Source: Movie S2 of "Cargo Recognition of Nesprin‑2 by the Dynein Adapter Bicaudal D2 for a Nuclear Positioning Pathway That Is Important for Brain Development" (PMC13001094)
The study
The authors model how the nuclear envelope protein Nesprin-2 contacts the dynein adapter BicD2, and use purified proteins to test how Nesprin-2 affects dynein motor complexes.

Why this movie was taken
It is the comparison sample without Nesprin-2. Bovine brain dynein and dynactin were mixed with full-length human BicD2 (1:1:1), diluted to 5 nM dynein and imaged by TIRF microscopy on microtubules fixed to glass. There are no cells. Only BicD2 carries a fluorescent label among the complex components; microtubules are rhodamine-labelled. Display colours are not explained; presumably green lines are microtubules and red spots are labelled complexes. The large bright green spots are not identified. Single panel. Movies in this study were taken at 100–200 ms per frame; the interval for this one is not stated. Scale bar 5 µm.

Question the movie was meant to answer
How do the labelled complexes behave on microtubules over time, and do they move along them?

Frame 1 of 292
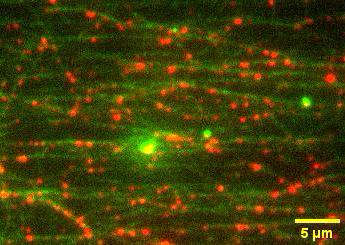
This is a dynein transport system rebuilt from purified parts on microtubules fixed to glass. Dynein walks toward microtubule minus ends by ATP hydrolysis, but mammalian dynein alone is a poor long-distance walker. Dynactin and an adapter such as BicD2 join it into a highly processive complex. From other work, full-length BicD2 without cargo is largely autoinhibited: its C-terminal cargo-binding domain folds back and hinders dynein–dynactin recruitment until a cargo such as Nesprin-2 binds. This sample is presumably the one without Nesprin-2, so it tests what the complexes do with the adapter unreleased: stay bound, diffuse, detach or walk.

BicD2 is already abundant at the surface. Many of its spots line up along the microtubules, most clearly as a string on the curved filament at lower left, which suggests binding to the lattice. Others lie off any visible filament and may be stuck to glass or sit on microtubules too faint to see. Spots differ in brightness, so some probably hold several BicD2 molecules. Because only BicD2 is labelled, a spot does not prove that dynein and dynactin are present. The large bright tubulin-channel bodies are perhaps tubulin aggregates. One frame cannot separate walking from static binding, nor reveal microtubule polarity.

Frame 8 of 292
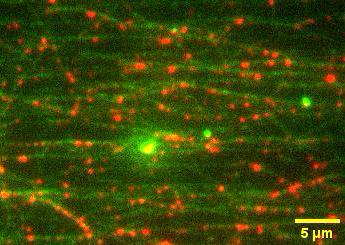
Most BicD2 stays bound where it was: nearly all bright spots, both on the microtubules and off any visible filament, hold their positions. If frames are 100–200 ms apart, only about 0.7–1.4 s has passed, so this shows attachments outlasting a second, not permanent immobility.

A minority of spots shift slightly, by roughly 0.2–0.4 µm. In the middle of the field, one faint spot moves a little one way along the filament direction, while a nearby one dims and edges the other way. Such small, opposed steps fit one-dimensional diffusion on the lattice, but slow walking on oppositely oriented microtubules, or position error in faint spots, could look the same. No spot makes a clear long run. In other work, activated dynein–dynactin–adapter complexes commonly move several hundred nanometres per second or more, so a fast walker should already stand out, whereas a slow one might not. The static majority fits autoinhibited or passively stuck BicD2, though the label cannot tell these from complexes with stalled dynein.

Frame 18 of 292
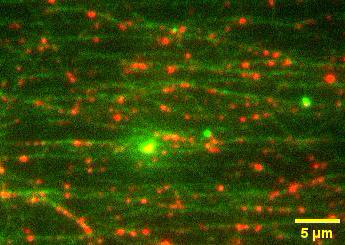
A few BicD2 complexes now creep along the microtubules while most stay anchored. One spot near the top of the field shifts rightward in small steps that add up to about 0.3–0.4 µm, and a bright one right of centre does much the same. On a microtubule at lower right, a fainter spot separates from a bright neighbour and moves off by roughly 0.6 µm, slowing at the end, while the neighbour holds still. At an assumed 1–2 s for the interval, these are a few tenths of a µm per second, slower than many activated dynein complexes.

Steps that keep one direction make slow walking more plausible than before, perhaps by the few BicD2 molecules that open without cargo, but runs this short could still be diffusion. Two spots at lower centre move apart, and the tubulin bodies stay fixed, so drift is not the cause. The majority still fits weak activation or passive attachment.

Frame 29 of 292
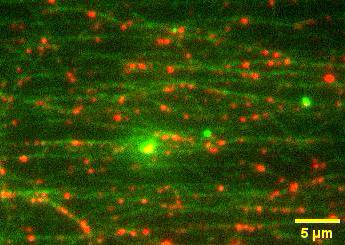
BicD2 complexes now give better evidence of directed motion, though most remain anchored. Beside the small tubulin body right of centre, one complex leaves a cluster of neighbours and travels about 0.9 µm rightward along the microtubule, moving fastest midway and then slowing without visibly reversing. In the lower part of the field, the left member of the pair noted before continues leftward by about 0.8 µm while its partner stays put. At an assumed 1.1–2.2 s, these runs average about 0.4–0.8 µm/s, approaching the range reported for activated dynein complexes. Walking on oppositely oriented microtubules could explain both, but polarity is unknown and single short runs cannot exclude diffusion.

Several bright spots, including one in the upper middle, resolve into two, so some held at least two separable complexes. The earlier creepers, near the top and right of centre, advance only another 0.2–0.3 µm. Mobility is thus uneven, as expected if BicD2 without cargo occasionally opens and activates dynein, probably while the rest stays inhibited or passively stuck.

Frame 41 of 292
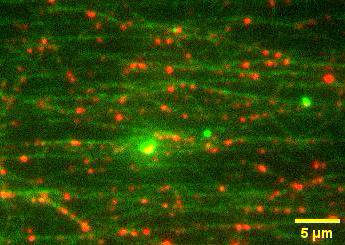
The same BicD2 complexes keep moving in the same directions, which makes processive walking likelier than diffusion for them. The complex that left the cluster beside the small tubulin body stays slow at first, then speeds up and covers another 0.8 µm or so rightward, about 1.7 µm in total. Its earlier slowing was therefore a pause, perhaps from an obstacle on the lattice or a briefly less active motor. The left member of the lower pair advances a further 0.7 µm leftward while its partner stays put. At an assumed 1.2–2.4 s, these average 0.3–0.7 µm/s.

Slower complexes, including the one near the top and a bright one at lower right, creep about 0.3–0.5 µm rightward. The bright doublet in the upper middle separates fully because its left half moves away by about 0.4 µm while the right half barely shifts; a motor acting on one of two neighbouring complexes would do this, though so short a step could still be diffusion.

Most BicD2 still barely moves. A minority, then, probably engages active dynein–dynactin. If this is the sample without Nesprin-2, such activity does not strictly need that cargo, though the label shows only BicD2.

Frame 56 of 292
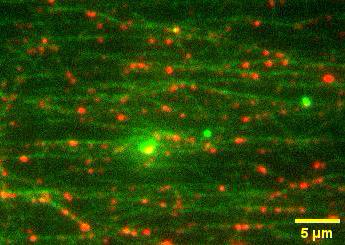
A subset of BicD2 complexes keeps walking, and longer one-way runs in both directions now make diffusion a poor explanation for the fastest. The complex right of the small tubulin body advances another 1.3 µm fairly steadily, about 3 µm in total, then slows as it reaches a fainter neighbour. The earlier creeper near the top covers about 1.1 µm, fastest at the end, so it was a slow or paused motor rather than a bound bystander. At an assumed 1.5–3 s, both average roughly 0.4–0.9 µm/s. In the upper middle, the left half of the separated doublet runs a further 0.7 µm leftward while its partner stays put, consistent with microtubules of mixed polarity.

At lower right, a bright complex moves off by about 0.6 µm, leaving a dimmer one behind, so that spot held separable complexes. Between the two compact tubulin bodies on the right, two neighbours converge until they are no longer resolved.

Most BicD2 remains anchored. Active dynein–dynactin probably drives the runners, perhaps through transient BicD2 opening, but this movie alone cannot show what activated them.

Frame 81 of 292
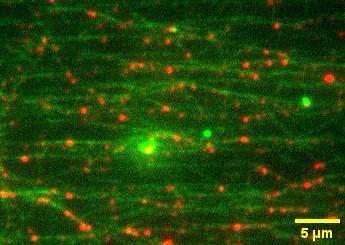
BicD2 complexes that are already under way keep walking, and others join them, so about a tenth of the followed spots now cover more than 0.5 µm. The complex near the top, once a slow creeper, now runs about 2 µm rightward at a nearly even pace. At an assumed 2.5–5 s, that is about 0.4–0.9 µm/s. Such sustained one-way travel is hard to explain by diffusion and fits processive dynein–dynactin. A fainter complex left of the right-hand tubulin body goes about 1.2 µm the same way without visibly reversing.

The former leader, right of the small tubulin body, advances only about 0.6 µm, merging with its fainter neighbour, then nearly stalls but stays bound. That neighbour may be a roadblock, though the motor may simply have paused. At the top, BicD2 separates leftward from a small tubulin-labelled spot that stays put, so their overlap was not a permanent attachment. At lower right, two complexes on one filament line shift rightward by 0.6–0.9 µm, perhaps sharing a track.

Most BicD2 still moves little over these few seconds, so fast transport remains a minority behaviour.

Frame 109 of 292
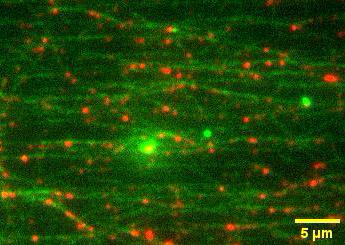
Individual BicD2 complexes switch between walking and pausing rather than keeping one speed. The complex right of the small tubulin body, nearly stalled before, resumes and covers about 0.9 µm in its original direction, so its halt was a reversible pause rather than permanent inactivation. The complex near the top goes another 2 µm rightward, fastest at the end; at an assumed 2.8–5.6 s, that is roughly 0.4–0.7 µm/s. Such persistence again favours processive dynein–dynactin over diffusion.

At lower right, a bright complex holds, then advances about 0.8 µm toward its neighbours, while on a nearby filament another separates leftward from a dimmer group that stays. Near the bottom, a bright complex also shifts leftward by about 0.8 µm, mostly in one short burst. These opposite directions fit mixed microtubule polarity.

On the upper-left filament, a BicD2 spot appears early and stays bound, moving little. It probably attached from solution, showing that binding need not start transport. Most BicD2 remains anchored.

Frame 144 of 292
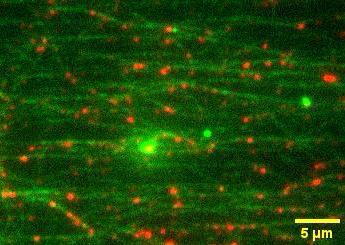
BicD2 complexes now show a reversal as well as one-way runs, though one-way runs still dominate the motion. The complex right of the small tubulin body gains about 0.5 µm rightward, stops, then backs up by about 0.8 µm. A single dynein does not normally walk toward the plus end over such a distance. It backs up smoothly, so a switch to a neighbouring antiparallel microtubule, or a pull from a second motor, would explain this as well as diffusion of a weakly engaged complex. One reversal after roughly 5 µm of travel in one direction does not undo the case for walking.

Other complexes keep one direction. At upper right, a dim complex travels about 1.7 µm leftward and closes on a row of others. At the bottom, one leaves a bright neighbour and runs about 1.6 µm rightward, then nearly halts. At lower left, one travels about 1.2 µm into its partner, after which they appear as one. A bright spot near the bottom disperses into a row of dimmer ones along one filament, so it probably held several complexes.

A bright BicD2 spot also appears late at lower centre and stays, probably landing from solution without starting transport. About a quarter of the followed spots shift by more than 0.5 µm; most others move little.

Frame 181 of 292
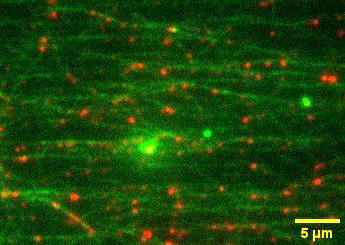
A minority of BicD2 complexes still travels one way, now at an assumed 0.2–0.4 µm/s, while most move little. The complex near the top right, the long runner noted before, gains about 1.6 µm rightward. On the left, another covers about 1.5 µm leftward without visibly reversing, then fades and blurs, perhaps by bleaching, losing BicD2 or splitting. Both still favour slow dynein walking on microtubules of mixed polarity.

At lower right, a bright complex that had crept about 1 µm one way along an oblique line reverses early and retraces about 1.2 µm, apparently passing its dimmer neighbour, then stays put. Over an assumed 1–2 s this is as fast as the forward runs, so a change of track or a second motor fits as well as diffusion, and the neighbour was no lasting block.

At lower centre, a BicD2 spot appears, holds, then shifts rightward by about 0.9 µm, so newly landed complexes can sometimes move after a delay. At the top, BicD2 drifts back about 0.4 µm to overlap the tubulin spot it had left, slow back-and-forth motion that suits a weakly held, diffusing complex.

The beads on the curved filament dim, through bleaching or detachment.

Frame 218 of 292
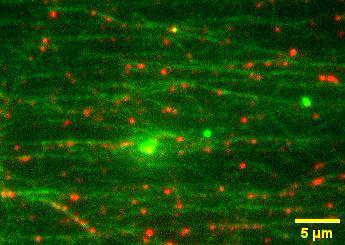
A few BicD2 complexes keep travelling in opposite directions while most move little, so weak, uneven activation persists. The runner near the top right gains about 2.5 µm rightward without visibly reversing, with its fastest step at the end; at an assumed 3.7–7.4 s, that is about 0.3–0.7 µm/s. In the upper middle, the complex that left its doublet partner early and has crept leftward ever since suddenly speeds up: its spot divides, one part stays near the old place and the other runs on leftward, about 2 µm in all. Partial release of a spot held by a stalled neighbour, or a newly engaged motor, could cause this. At lower right, the bright complex that had reversed starts almost still, then moves about 1.2 µm further leftward, fastest midway, and slows. This again suggests a dynein motor that engages and pauses, on microtubules of mixed polarity.

A bright BicD2 complex appears abruptly late at upper right, probably landing from solution. Its first shift, about 0.6 µm, runs across the filaments rather than along them, which fits a loose tether or hop better than walking. Just below, a bright spot spreads into a dimmer streak along its filament, so several complexes there may be separating. The bright pair at far right spreads into about three, so it held several complexes. At the top, BicD2 now overlaps the tubulin spot almost fully, completing its return.

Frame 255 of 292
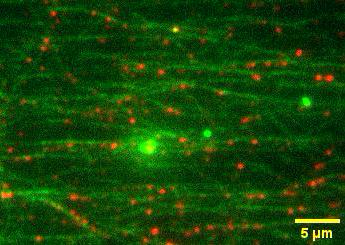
BicD2 complexes still walk or creep singly in both directions while most stay anchored, with no sign that activity spreads to the rest. Below the right-hand tubulin body, a dim complex moves about 1.2 µm rightward without visibly reversing. Beside the large central tubulin body, another first creeps, then speeds up late, ending about 1.2 µm to the left. At an assumed 3.7–7.4 s, these average roughly 0.2–0.3 µm/s. This fits slow dynein walking with pauses on microtubules of mixed polarity, though diffusion could contribute.

The bright complex that had just landed at upper right now moves about 0.8 µm along the filament direction, then stops, so it probably engaged a microtubule after its sideways shift. At far right, a dim complex leaves the bright pair and fades from view, by detachment or bleaching. Near the bottom, a bright spot splits, and one part moves about 1.3 µm toward the beaded row, again pointing to several complexes per spot. Two others, at upper right, converge, so shared spots can also form by encounter.

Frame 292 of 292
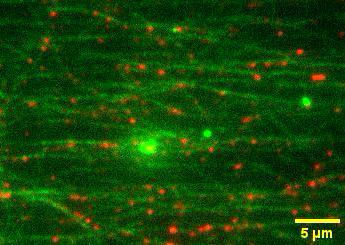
BicD2 complexes still run individually at the end, and two of the runners had hardly moved until now, so long-bound complexes remain able to start. Near the bottom, a bright complex that had crept only about 1 µm since the first frame moves about 2 µm rightward, slowly at first, faster midway, then slowing again; another near the lower-left corner, equally slow before, covers about 1.8 µm the same way. At an assumed 3.7–7.4 s, these average roughly 0.2–0.6 µm/s, consistent with dynein that pauses for a long time and then walks. Dynein may have engaged late, or a block on the lattice may have cleared. Below the right-hand tubulin body, the dim complex gains another 1.1 µm and slows, while left of the central body one complex moves about 0.9 µm leftward.

At the top, BicD2 leaves the tubulin spot on the opposite side from its first departure, so back-and-forth diffusion explains it better than directed walking. The far-right pair closes to near-contact, another shared spot formed by encounter.

Most BicD2 moves little in any few seconds, but over the whole movie many bound complexes have crept or walked a micrometre or more, mainly in one direction. The system thus seems largely bound, intermittently motile and only occasionally diffusive; whether Nesprin-2 is absent here, and what it would change, these frames do not show.

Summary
Purified dynein, dynactin and labelled full-length BicD2 meet here on glass-fixed microtubules. In other work, the adapter activates processive dynein but is largely autoinhibited without cargo (PMC8956292). At an assumed 100–200 ms per frame, the movie lasts about 29–58 s. BicD2 is bound from the start, and over any few seconds most spots hardly move. Within about 3–6 s (frame 29), a minority travels in one direction. The complex near the top moves about 9 µm by frame 181 (18–36 s), averaging 0.25–0.5 µm/s, and then continues, which fits dynein walking. The complex right of the small tubulin body goes about 5 µm, then backs up by frame 144. An upper-middle complex travels about 7 µm the opposite way, mostly slowly, fitting mixed microtubule polarity. Some complexes arrive, split or merge. Running continues singly to the end without spreading, while BicD2 signal fades through bleaching, detachment or both. Slow travel is common: of 56 initial spots that could be followed cleanly, about half end more than 0.5 µm away and 21 more than 1 µm.

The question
Partly answered. Labelled complexes do move along microtubules: over a few seconds most stay put or creep, a minority runs for micrometres, with pauses, and a few reverse. Frames 29, 81 and 181 show the clearest run, near the top. Frames 1, 81 and 292 show BicD2 passing the small tubulin spot and returning, which suits diffusion. Most longer displacements are one-way, so they probably reflect active dynein–dynactin, but only BicD2 is labelled, polarity is unmarked and speeds rest on an assumed interval.

The sample's identity is doubtful. In the companion movie, followed in the same way, about 10% of spots move more than 0.5 µm in 60 frames, against about 32% here. With another cargo, Nup358, complexes walked at 0.42 ± 0.26 µm/s, and cargo-free ones made about five times fewer processive runs (PMC8956292). The behaviour here therefore fits a cargo-activated sample at least as well as the one without Nesprin-2. One movie of each, possibly at different intervals, cannot settle this.

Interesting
First, seemingly anchored complexes can move late. Two that crept only about 1 µm until frame 255 then ran about 2 µm each (frame 292). Dynein may engage late, or a roadblock may clear. I am fairly sure of the motion, not its cause. Repeating with ATP removed, or without dynein, would test whether a motor drives it.

Second, some BicD2 spots split (frames 41, 218) while others merge (frames 56, 292). Spots may hold several complexes that associate reversibly, or merely lie close together. Splitting is clear, true association uncertain. Two-colour BicD2 and bleaching-step counts would test it.

Third, two complexes retreat smoothly by about 1 µm (frames 144, 181), one apparently passing its neighbour. A change of track, a second motor or diffusion could explain this; it is tentative, from two events. Microtubules with marked polarity, plus three-colour imaging of dynein, dynactin and BicD2, would test it.

